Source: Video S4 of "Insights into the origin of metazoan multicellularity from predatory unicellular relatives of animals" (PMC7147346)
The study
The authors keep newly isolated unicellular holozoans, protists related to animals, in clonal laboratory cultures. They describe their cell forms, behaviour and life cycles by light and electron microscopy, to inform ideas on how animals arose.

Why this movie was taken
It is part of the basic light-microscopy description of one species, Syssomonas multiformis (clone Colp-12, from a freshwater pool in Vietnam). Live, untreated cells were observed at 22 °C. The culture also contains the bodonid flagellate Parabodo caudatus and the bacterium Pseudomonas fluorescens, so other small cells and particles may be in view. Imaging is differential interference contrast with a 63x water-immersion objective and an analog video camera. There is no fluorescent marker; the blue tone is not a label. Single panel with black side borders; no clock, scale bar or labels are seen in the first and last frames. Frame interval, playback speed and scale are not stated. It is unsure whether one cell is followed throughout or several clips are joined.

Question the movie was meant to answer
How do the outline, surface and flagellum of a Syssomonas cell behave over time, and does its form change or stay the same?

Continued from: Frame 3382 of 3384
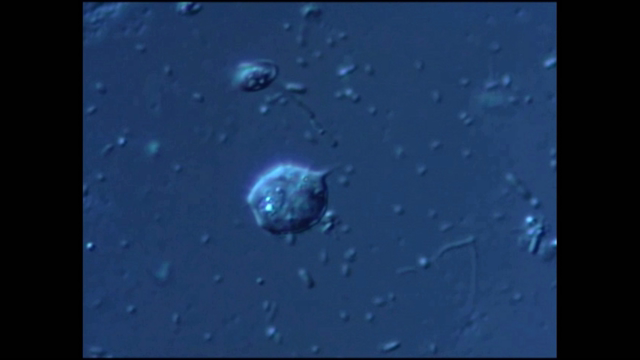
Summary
*Syssomonas* has no rigid wall in these stages, so cortical tension and probably actin can reshape it while its single flagellum is given up. The movie joins clips of probably five cells, and its titles name three ways of losing the flagellum. The first cell (frames 1–1240, "Retraction of flagellum into the cell") shortens its flagellum from about 31 to 20 µm (by 428), 8 µm (834) and 3 µm before it is gone (by 1233), while its flagellar corner comes and goes; it then spreads a broad clear lobe, labelled "Amoeba". The second (by 1667–2535, "Flagellum convolution under the cell-body") sweeps its flagellum around a stationary body until it vanishes, then turns a pointed projection into a blunt corner. The third (by 2542–2871, "Flagellum discarding from the cell") sheds its flagellum nearly whole by 2710 and stays round beside it. The fourth (by 2948), also labelled "Amoeba", is compact with fine rays. The fifth (by 2983–3382) bears short spikes, shows a pointed corner after a jump in the movie, then withdraws and rebuilds it. No cell swims, crawls, divides or visibly feeds. Dynein probably bends the attached flagella, but no molecule was labelled.

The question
The movie largely answers this. Form clearly changes: the first cell goes from a drawn-out flagellate to a lobed amoeboid cell (1 to 1240), and the last cell's pointed corner is reversible (3032–3382). The surface also changes, from smooth to bearing fine projections, probably filopodia. The flagellum bends slowly without propelling the cell and is lost in different ways, as published work also reports [PMC8061703]. Retraction is supported by steady shortening seen at several focus levels, although whether the axoneme enters whole or is dismantled is not shown. Winding beneath the body is supported by the sweep, but no coil is seen. Shedding is shown directly by a widening gap (2710–2864). The cuts prevent following any one cell through a full cycle, two jumps within the last clip hide part of its shape change, no regrowth is seen, and without a frame interval no rates can be given.

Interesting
1. The shed flagellum stays about 45 µm long and shows no beating, with a hook that becomes a knob (2710–2864). The knob could be resealed membrane or a curled axoneme tip. Shedding is well supported, the knob's nature is not. Electron microscopy and membrane dye could identify it; changing external calcium would test for a *Chlamydomonas*-like trigger [PMC5068960].

2. The second cell's flagellum sweeps through nearly 290 degrees around a body whose bulge stays in place, while its exposed part falls from about 30 to 4 µm and then vanishes (by 1667–2381). The first cell's flagellum shortens as much without circling. I am confident of the sweep, and fairly confident of winding because the title says so. Fast focal stacks with labelled tubulin would show the hidden part and separate winding from retraction.

3. The last cell rebuilds its pointed corner at nearly the same margin (3032–3382), perhaps from a persistent cortical site. Confidence is low to moderate, since rolling or refocusing could contribute. Live actin labelling, actin or myosin inhibitors, and marking the flagellar base would test whether the site is fixed.

